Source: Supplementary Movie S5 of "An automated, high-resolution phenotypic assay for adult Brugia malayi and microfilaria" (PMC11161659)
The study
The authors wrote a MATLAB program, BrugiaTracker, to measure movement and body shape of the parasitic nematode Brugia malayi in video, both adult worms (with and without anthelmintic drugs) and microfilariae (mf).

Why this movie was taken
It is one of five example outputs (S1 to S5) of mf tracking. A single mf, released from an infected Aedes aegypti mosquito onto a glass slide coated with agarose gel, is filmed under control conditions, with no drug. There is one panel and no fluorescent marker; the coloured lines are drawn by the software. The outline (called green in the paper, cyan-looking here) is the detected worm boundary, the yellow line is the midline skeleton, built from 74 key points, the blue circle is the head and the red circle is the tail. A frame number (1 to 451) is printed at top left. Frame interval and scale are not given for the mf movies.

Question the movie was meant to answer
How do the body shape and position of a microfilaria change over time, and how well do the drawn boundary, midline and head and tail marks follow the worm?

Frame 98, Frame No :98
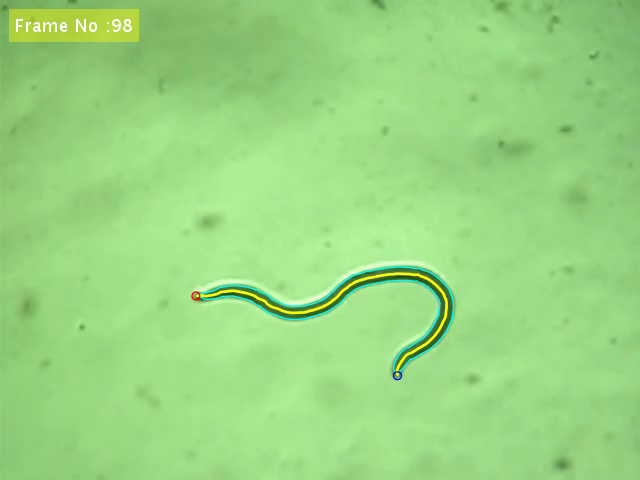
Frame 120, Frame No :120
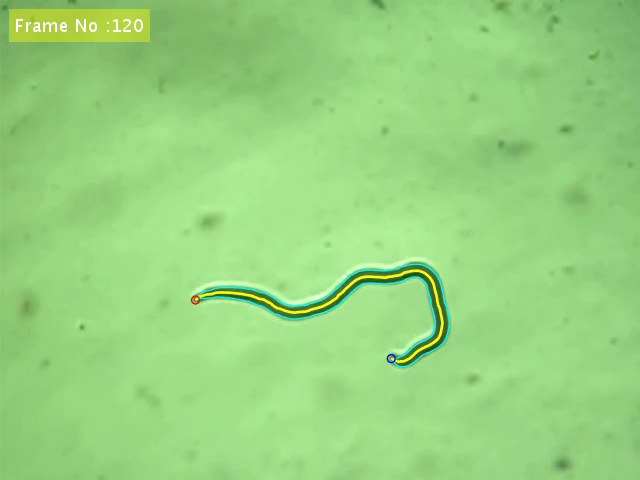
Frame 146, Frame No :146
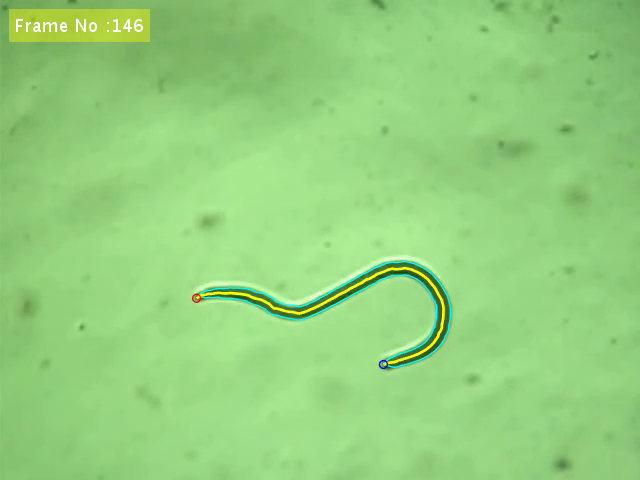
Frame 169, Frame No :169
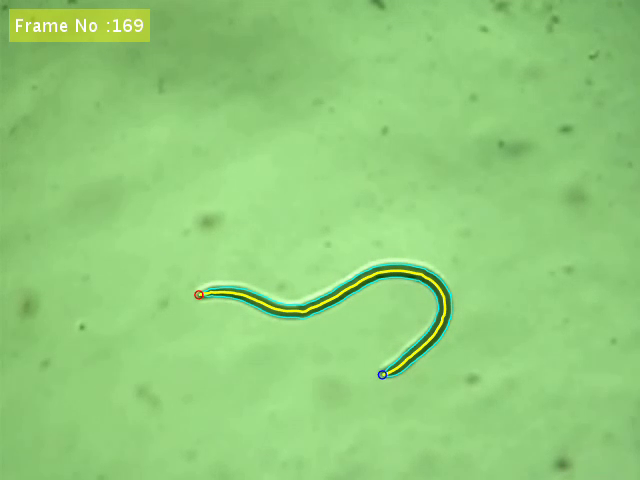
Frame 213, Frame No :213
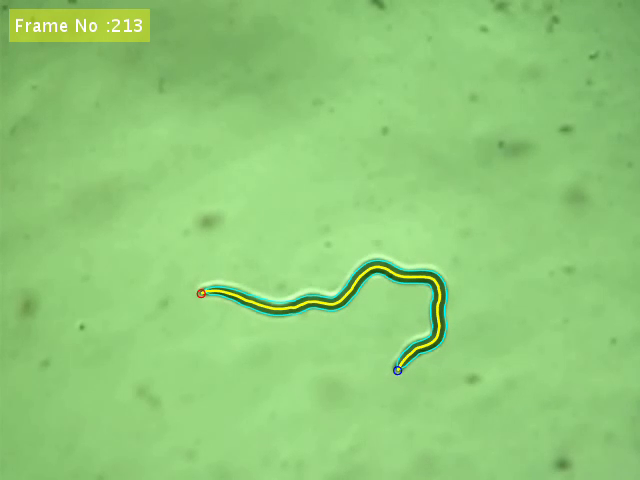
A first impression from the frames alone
Head curling may be a fairly regular slow rhythm of about 50-55 frames. Seen in frames: the most open or outward head postures fall near frames 98, 153, 206, 257, about 304-309, 375-377 and 425-428. Most intervals are about 50-55 frames, with one longer gap in the 304-377 stretch. Inward curls alternate with them (near 129, 232-235, 286, 344-361, 411-417). The notes call the head cycle repeated but do not treat it as a clock. It continues while the body behind is a smooth C, cornered or folded, and whichever way the bends drift. Inference: a head oscillator may run semi-independently and fail to entrain the body. C. elegans has several rhythm generators in its forward circuit, so this is plausible, but these turning points were read by eye from sparse frames.

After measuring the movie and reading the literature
Parasite larva swings its head tip semi-regularly
In one movie the very tip of a filarial larva's head bends in and out about every 53 video frames, eight times in all and more evenly than random wobbling would usually give, but only one of four sister movies clearly shows something similar and whether the head runs independently of the body could not be settled.

A Brugia microfilaria, nearly anchored on agarose in Movie S5, swings its head in and out. The first reader timed this by eye at 50-55 frames and proposed a head oscillator that fails to entrain the body. The decisive test of that idea, perturbing or recording neurons, cannot be run on a movie, and the movie-based tests are mixed.

The timing is there, but only at the very tip. Measured on the front 5% against the stretch just behind, eight outward and eight inward turns alternate with mean interval 53 frames and CV 0.18-0.19; each is visible in the worm. An oscillating model beats a smooth random one (bootstrap p 0.005; about 0.03 allowing for six windows). Intervals are more even than that random model gives (p 0.017). It is no clock: the fitted correlation fades within a cycle, and the fitted period is 83 frames rather than 53. Using the front 10-20% of the body, the rhythm disappears.

Does the head fail to entrain the body? With strict linking, 0 of 15 tip bends pass 20% of the body; with looser settings 4 to 13 of 15 do, though the shifted control rises too. Mid-body has a different spectral peak and no 1:1 locking to the tip, but head bending modestly predicts later shifts of the body bends (r -0.54, p 0.04 uncorrected). So independence is undecided.

Among four other worms, one repeats the rhythm clearly (S2, 72 frames), one weakly (S3) and two not (S1, S4). The S2 case needs its red circle to be the head, which outline width and wave direction favour, and it was found by searching both ends. In S2 the neck follows the tip one-to-one and 13 of 25 bends pass 20% of the body, the opposite of a decoupled head.

The source paper mentions head probing, calls mf bending chaotic and says spectra have not been extracted. Its mf figures, 6 to 8, show no head angle or period, nor does the supplement. In C. elegans, head-casts that stop before mid-body are well described (PMC7014571), as are multiple rhythm generators (PMC5780042). What remains new is a measured, semi-regular tip rhythm in 2 of 5 microfilariae.

Best reading: semi-regular head-casting, a new case of a known nematode behaviour. One generator with fading bends explains it at least as well as two oscillators. More worms, a known frame rate and verified head labels would decide.

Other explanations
1. Smooth random wandering whose turns look regular. For: 8 cycles, fast damping, window-dependent, not clear in 3 of 4 other movies, corrected p only about 0.03. Against: bootstrap p 0.005, CV p 0.017, 4 of 6 windows agree, and S2 passes the same tests. About 25%.
2. One undulation generator whose bends fade on the way back because the worm is nearly anchored. For: S2 tip bends drive the neck 1:1 and 13 of 25 pass 20%; S5 body shift follows head bending. Against: in S5, 0 of 15 pass 20% under strict linking. This is a rival about mechanism, compatible with head-casting, and the movies do not separate it from two oscillators. About 45%.
3. Tracking artefact. For: the outline misfits in 322-339; the tip is a few pixels wide. Against: those frames are excluded and swings of 30-130 degrees are visible in the worm. Under 5%.
4. Wrong end marked as head. For: Fig. 7A seems to colour this worm the other way. Against: the blue end is blunter (half-width 3.6/4.0/4.2 px at 3/5/8% versus 2/3/3 px at 97/95/92%). Wave direction is weak support in S5, since the net shift comes mainly from the first 100 frames. About 10%.

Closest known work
Nearest: PMC7014571 (Kaplan 2020, C. elegans; opened at passages): ~1 Hz head-casts ending anterior to mid-body, nested in ~0.5 Hz propagated bends, more frequent when crawling is slow. Same: repeated head bends, many of which stop early. Differs: other species, neurons recorded and phase nesting shown. Left as new: a measured, semi-regular tip rhythm in 2 of 5 B. malayi mf.
PMC5780042 (Fouad 2018; opened at passages): several rhythm generators; head and tail can undulate at different frequencies after perturbation. Here there is no perturbation.
PMC11161659 (source; opened): head probing mentioned, mf bending called chaotic, no rhythm measured.
PMC8560089 (not opened; search abstract only): relaxation-oscillator model of C. elegans locomotor rhythm.
Five searches on mf/filarial motility returned no quantified mf head rhythm; this is a limited search.

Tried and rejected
- 1-10/12-22% window: negative in S5. The method does detect injected 52-frame rhythms: at full power with jitter up to 0.2, 0 of 400 runs per setting were as low as the real acf; at half power with jitter 0.2-0.3, 1.5-3.5% were.
- 1-15/16-30 and 1-8/20-30% windows: mean intervals 61-95 frames, CV 0.24-0.39.
- Same test at the blue-circle end: S1 gain 1.1, S2 -1.5, S3 0.3, S4 -4.6. S2's blue end has low interval CV (0.23/0.09) on only 5-6 slow turns, so low CV alone is weak evidence.
- S2 red end was found by searching both ends of 4 movies (8 choices): gain 7.9, bootstrap 0 of 120, CV p 0.002; about 0.02 for CV after correction. S4 red end: CV p 0.89.
- 2:1 head/body nesting: S2 not significant (p 0.15-0.39); S5 p 0.004 at 20-30% is one of 16 tests.
- My first statement that all S5 tip bends stop by 16%: withdrawn as a firm claim after the settings test.
- Cannot be run: conversion to seconds, and any causal test of an oscillator.

